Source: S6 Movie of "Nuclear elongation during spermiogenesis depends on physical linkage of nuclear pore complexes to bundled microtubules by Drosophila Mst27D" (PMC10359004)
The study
The authors ask how the nucleus of Drosophila melanogaster spermatids is reshaped during sperm formation. They study Mst27D, a testis-specific protein with a domain similar to that of the microtubule-binding protein EB1, and its relation to nuclear pores and to the dense complex, a microtubule-containing structure in the cytoplasm beside the pore-containing part of the nuclear envelope.

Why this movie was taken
It follows both markers live in spermatids that have Mst27D function, late in the period of nuclear shape change. Cysts (groups of connected spermatids) were released from dissected testes and kept in culture medium. Green is EGFP-α-tubulin (microtubules); magenta is Mst27D-mCherry; overlap looks white or pale. DNA and nuclear envelope are not labelled. Single panel, maximum intensity projection of a spinning disc confocal stack, showing a region with some of the clustered nuclei. About 2 min between frames, for about 10 h 20 min; the printed clock (h:min:sec) starts at zero with the movie. Scale bar 2 µm.

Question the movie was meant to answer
How are microtubules in the dense complex region arranged over time, and where is Mst27D relative to them?

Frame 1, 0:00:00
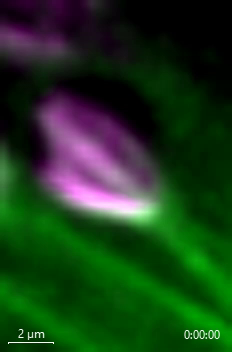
Each spermatid must turn a round nucleus into a thin needle while it builds a flagellum. In *Drosophila*, a cyst of 64 connected spermatids does this in near synchrony. On one side of each nucleus, nuclear pores gather in the envelope and cytoplasmic microtubules line up against it in the dense complex. Mst27D, with its EB1-like domain, is a candidate to couple those microtubules to the pore-rich envelope, perhaps helping to bundle them into a stiff scaffold. The movie tests whether Mst27D stays with these microtubules as they rearrange.

At the start, reshaping seems well under way. Mst27D covers an elongated patch about 7 µm long, presumably along one nuclear flank. Within it, Mst27D and tubulin share lengthwise ridges, one through the middle and a stronger one along an edge, with a weaker sheet of Mst27D between and beside them. The ridges converge at one end, where tubulin is strongest and tubulin-rich strands continue away; this is probably the tail end, near the basal body. The microtubules are therefore partly gathered but not yet one bundle, although projection could superimpose separate layers or a neighbouring nucleus. Tubulin-poor space around the patch probably includes the unlabelled nucleus. Strands running alongside without Mst27D are likely flagellar axonemes or other cytoplasmic microtubules, so Mst27D favours the perinuclear set.

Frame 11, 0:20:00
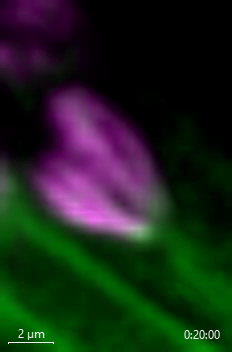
The dense complex keeps its basic layout over these 20 minutes, with no sign yet that its microtubules are merging into a single bundle. The middle and edge ridges, both carrying Mst27D and tubulin, persist and still converge on the tubulin-rich end, so the set is fairly stable as a whole, although individual microtubules could still be turning over unseen. The constant tubulin focus there fits the proposed basal-body end.

The edge ridge goes from a compact band to a broader, fainter one with fine lengthwise streaks. The spermatid probably rolled slightly, showing a curved microtubule sheet more face-on; loosening of the bundle is possible but less likely. The neighbouring spermatid's Mst27D band also fades and blurs, and tubulin dims generally, so a focus shift or bleaching may contribute, and the dimming need not mean depolymerisation. Mst27D stays confined to the perinuclear set, while the long strands alongside still lack it.

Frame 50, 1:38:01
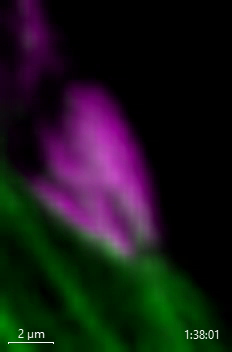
The dense complex is rearranging its microtubules slowly and still has not gathered them into one bundle. Its Mst27D-covered area is only slightly longer and about as wide as before. The ridges change in relative strength: the once dominant edge ridge thins and fades, while a broad ridge through the body becomes the main one. By 1:24 a cleft separates the edge ridge at the end away from the tail. Microtubules could be shifting sideways into the main set, but a rolling, curved sheet, or a second spermatid's complex overlapping this one, would look similar.

Mst27D still follows these ridges and the sheet between them. Tubulin dims inside the complex more than in the tail strands, so bleaching alone is an incomplete explanation; microtubule loss or a focus change is possible. The tubulin focus is therefore less constant than I suggested earlier. A thick strand without Mst27D now leads directly from the converging end and lies closer to the complex's long axis, strengthening the tail-end reading.

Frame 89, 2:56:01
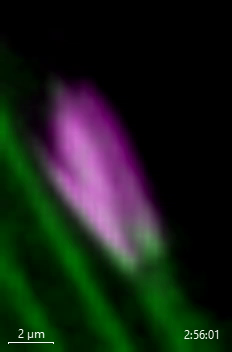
The dense complex is now narrowing and concentrating its microtubules toward one side, but its two ridges do not stay merged. Its Mst27D area shrinks from about 4.4 to 3.7 µm wide while lengthening slightly. Within minutes of 2:00, tubulin and Mst27D both strengthen on the edge-ridge side, and from about 2:16 to 2:40 the cleft beside that ridge nearly disappears in tubulin. By 2:48 it is open again, with the ridges about 1.4 µm apart rather than 1.8. Lateral packing, perhaps by Mst27D crosslinking, would bring the ridges closer; but so brief a closure, with both markers shifting together, points at least partly to rolling of a curved sheet.

Tubulin recovers within the complex, so its earlier dimming was probably due to focus or orientation rather than lasting microtubule loss. The opposite flank keeps Mst27D with little tubulin, as expected if some Mst27D sits on the pore-rich envelope.

Two tubulin foci remain at the tail end, about 1 µm apart, so bundling is incomplete or two spermatids overlap. A neighbour briefly shows the same tail-end focus. The Mst27D-free tail strands now run nearly parallel to the complex.

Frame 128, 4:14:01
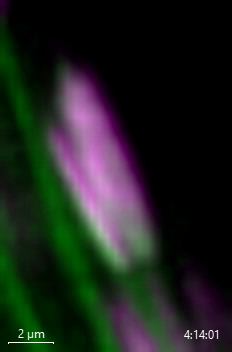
The Mst27D-covered area continues to narrow, by roughly 15%, and lengthens slightly, but its microtubules do not merge. The cleft between edge and body ridges stays open for most of this time, leaving the edge ridge as a thin, separate band by 4:14. Each ridge leads to its own tubulin focus at the tail end. Two overlapping spermatids would give this, but one split microtubule set is at least as likely: the ridges keep within 2 µm of each other while neighbouring complexes drift past, and in other spermatids of this kind with labelled chromatin, a single nucleus can carry two bundles splayed from one tail focus.

In the body, tubulin spreads toward the opposite flank, most clearly between about 4:00 and 4:16, leaving only a narrow rim of Mst27D without much tubulin. Microtubules may be packing across a shrinking pore-rich envelope, or the sheet may have turned so that the two markers superimpose.

More Mst27D patches appear tailward from 3:36, beside the tail strand. These are probably complexes of staggered neighbours shifting into view, rather than Mst27D spreading along the tail.

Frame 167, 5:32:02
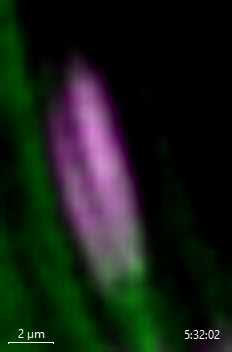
The dense complex keeps lengthening slightly, to about 10 µm, but it hardly narrows and still holds two ridges. The cleft between them is at its deepest from about 4:48 to 5:20, with the ridges about 1.7 µm apart, so the set is not yet bundling across its width. Within the body, microtubules and Mst27D concentrate into a narrower ridge, clearest from 4:52 in the half away from the tail, which could be local bundling. The opposite flank keeps most of the tubulin it had gained by 4:14, with a thin outer rim still rich in Mst27D, so that spread has lasted rather than reversing.

The edge ridge stays a distinct band until 5:20. By 5:32 it is broader and fainter, weak Mst27D fills the cleft, and its outer side changes from tubulin-rich to Mst27D-rich. So quick a switch between sides favours rolling of a curved sheet, or of overlapping complexes, over microtubule rebuilding.

The stronger tail-end focus now lies on the body side and runs directly into a Mst27D-free tail strand, supporting a basal-body position. The tailward Mst27D patches drift away from the complex and mostly out of view, as expected for staggered neighbours.

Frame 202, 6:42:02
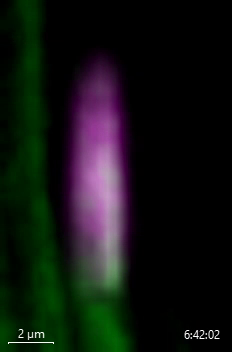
The dense complex is now becoming one narrow unit. It had two ridges until about 6:08; by 6:30 the cleft at the end away from the tail has filled, and its width falls from about 3.2 to 2.5 µm, with little change in length. Microtubules from the two ridges could be drawing together as the pore-rich envelope beneath shrinks, with Mst27D probably linking them. An earlier closure reversed, however, and a curved sheet turned edge-on would also look narrower, so lasting bundling is not yet shown.

Inside this outline, the markers do not fully coincide. By 6:42 tubulin is strongest in a ridge along one side, running to a single dominant tail-end focus, while Mst27D extends beside it and toward the far end, where tubulin is weak; focus softening may exaggerate this.

The Mst27D-free tail strand now lies almost in line with the complex. A tubulin-poor gap separates them on and off, most clearly around 5:50 to 6:02, and may mark the basal-body junction. From other work, the centriole adjunct around the basal body nucleates the perinuclear and tail bundles in opposite directions (PMC7765066), so the bright focus is more likely the start of the perinuclear bundle than the basal body itself.

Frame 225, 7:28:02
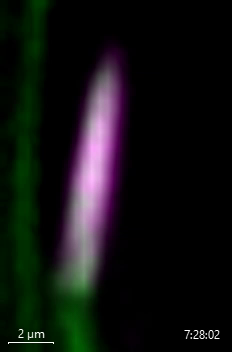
The dense complex remains a single unit and is becoming more needle-like. No cleft reopens, so this closure has outlasted the earlier one, which makes lasting bundling more likely. The complex narrows from about 2.5 to 2 µm, lengthens slightly and tapers away from the tail. The narrowing is steady from about 7:00, but the shared signal brightens sharply only after 7:20, so a curved sheet turning edge-on probably adds to any true packing.

Microtubules now run nearly the whole length, reaching close to the far tip by about 7:10, and share a central core with Mst27D. The weak far-end tubulin I noted at 6:42 was therefore probably a focus or orientation effect, although growth to the tip is possible. Mst27D alone forms a thin rim, mainly along one flank, as expected if it also lines the pore-rich envelope.

The tail-end tubulin focus fades and partly recovers, so its strength is not a steady trend. The tail strand still lacks Mst27D.

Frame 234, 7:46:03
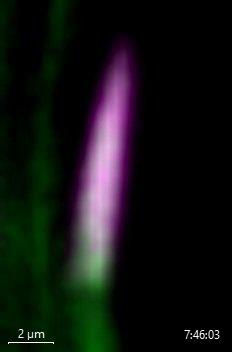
The dense complex has reached a quiet phase: its microtubules hold together as one straight bundle, about 11 µm long and 2 µm wide, with no reopened cleft and no clear further narrowing. It tilts and partly swings back between 7:32 and 7:44 without splitting or shortening, which strengthens the case for lasting bundling over a chance edge-on view. Mst27D stays with the microtubules along most of this length, as expected if it helps hold the bundle together, though colocalisation cannot show that it does.

The tail-end micrometre or so remains rich in tubulin with relatively little Mst27D, so the microtubules probably extend past the main Mst27D zone toward the basal body. The Mst27D-free tail strand now almost abuts this end, across only a slight dip in tubulin.

By 7:46 the Mst27D rim flanks both sides and the tip. Mst27D could surround the microtubule core, but blur from a brighter mCherry signal would look similar, so my earlier reading of the rim as nuclear envelope is less secure.

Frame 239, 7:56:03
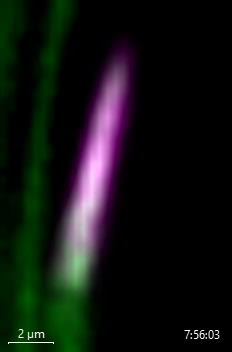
The dense complex stays one straight bundle, and its core tightens. Its width falls by about a tenth, to roughly 1.8 µm, while length stays about 11 µm, and the zone shared by microtubules and Mst27D becomes narrower and brighter around mid-length, mostly by 7:50 and peaking near 7:54. Closer lateral packing of Mst27D-linked microtubules would produce this. The complex also tilts a few degrees as its tail end swings toward the neighbouring strands, and the core only regains the brightness it had during the similar tilt around 7:36, so a slight roll that stacks more of the sheet in projection probably contributes.

Microtubules fan out slightly at the tail end, where fine lengthwise streaks persist and Mst27D remains relatively weak. The bundle is therefore tightest away from the tail, which fits crosslinking by Mst27D without proving it.

The Mst27D rim remains on both flanks. Any imbalance between them is at the limit of resolution, so it does not tell envelope-bound Mst27D from blur.

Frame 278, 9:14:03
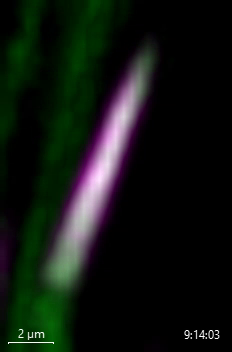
The dense complex holds as one straight, slender bundle while its microtubules come to match Mst27D over more of its length. It lengthens only slightly, to about 11.5 µm, with little narrowing, so gross reshaping has slowed. At the far tip, Mst27D extends about 0.7 µm beyond tubulin until 7:56, about 0.3 µm beyond it from 7:58 to 9:10, and no clear distance by 9:14. The shared core also evens out, as tubulin gains relative to Mst27D. Microtubules may be extending toward the limit of the Mst27D zone, or Mst27D may be thinning at the tip; faster mCherry bleaching or a focus change could contribute.

Mst27D and tubulin remain centred on the same axis to within the resolution of the movie. The thin rim of Mst27D looks broader on one flank or the other in single frames, but these differences do not last, so they give no evidence that the bundle rolls or that Mst27D lies on one side of it.

From about 8:12 a neighbour's complex appears, ending in a tubulin-rich zone that leads into one of these Mst27D-free strands. This supports identifying the strands as tails of staggered, similarly oriented spermatids.

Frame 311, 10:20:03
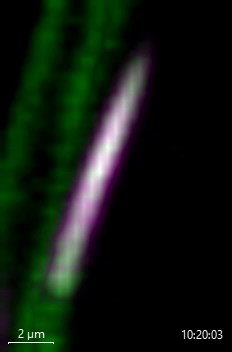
The dense complex ends the movie as a slightly tighter, still straight bundle, its length almost unchanged at about 11.5 µm while its width falls by about a tenth, from roughly 1.8 to 1.6 µm. The microtubules change most in the tail-end part: slightly fanned at 9:14, they draw together, mainly around 9:36 to 9:48, and end in a compact tubulin-rich cap with less Mst27D, next to the tail strand. Mst27D-assisted packing as the envelope beneath narrows would explain this, though a slight roll could add to it.

Mst27D stays with the microtubules along most of the bundle, and the two share the same axis. Its faint rim shows no lasting preference for either flank that this movie can resolve.

At the far tip, tubulin and Mst27D now end together on average, with the tip tubulin-rich in some frames, as at 10:12, and faintly Mst27D-edged in the last. The near-match reached by 9:14 has therefore lasted. Microtubules do not grow clearly past the Mst27D zone, but Mst27D no longer extends alone beyond them. The single bundle has now held since about 6:30, making lasting bundling the best reading.

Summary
A spermatid reshapes its nucleus into a needle while microtubules in the dense complex line its pore-rich envelope. Mst27D may link those microtubules to each other and to the pores. At 0:00, the complex is about 7 µm long, with microtubules and Mst27D sharing two main ridges that converge at the tail end and a weaker sheet between them. By 2:56, it is longer and about 3.7 µm wide. The cleft between the ridges almost closes from about 2:16 to 2:40 but is open again by 2:48 and is deepest around 5:00, so rolling or overlap of two spermatids probably explains part of these changes. The ridges become a single unit between 6:08 and 6:30, and no cleft reopens. Narrowing is fastest from then until about 7:28. By 7:46, one straight bundle is about 11 µm long and 2 µm wide. It tightens to about 1.6 µm by 10:20 with little lengthening. Lateral packing as the nucleus narrows is the best reading, though the nucleus itself is unlabelled.

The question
The movie answers this partly. The microtubules go from a broad sheet with two ridges (0:00, 2:56) to one narrow, lengthwise bundle (6:42, 7:46, 10:20). Mst27D accompanies them throughout, overlapping along most of their length, and is absent from the neighbouring tail strands. The overlap is incomplete: tubulin dominates at the tail end, and Mst27D lies alone on one flank early (2:56) and at the far tip until about 9:10. Late differences between flanks are too small to resolve. The change to one bundle is clear in projection, but rolling and possible overlap limit how much is true bundling. With one main complex and no envelope or pore label, the movie cannot show that Mst27D causes bundling or tethers microtubules to pores. In a companion recording of spermatids lacking Mst27D, at lower magnification, nuclei elongate but stay broad, which fits a need for Mst27D.

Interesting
1. Mst27D spreads along dense complex microtubules but not visibly along tail strands, despite its EB1-like domain. It may bind the lattice only near nuclear pores, recognise a tubulin modification, or sit in the bridges that electron microscopy shows between dense complex microtubules; that study saw no microtubule links to the envelope (PMC7765066). The selectivity is fairly certain, its cause unknown. Mislocalising pores, altering tubulin modifications and imaging every few seconds for end-tracking would test this.

2. A tubulin-rich cap with little Mst27D persists at the tail end (2:56, 6:42, 7:46, 10:20). It probably lies where the perinuclear bundle starts, at the centriole adjunct around the basal body, known to nucleate perinuclear and tail microtubules in opposite directions (PMC7765066). The cap is clear, its identity a guess. Co-labelling a centriole protein and a nucleoporin, plus electron tomography, would show which.

3. Narrowing and lengthening seem partly uncoupled: until about 5:32 the complex mainly lengthens, by roughly a third, while it narrows; from 5:32 to 7:28 it loses nearly 40% of its width but gains only a few percent in length. Merging of the two microtubule ridges, or chromatin compaction, may drive this later stage. Confidence is moderate at best because rolling changes apparent width. Volumetric imaging with DNA and envelope labels, with and without microtubule depolymerisation, could separate these.

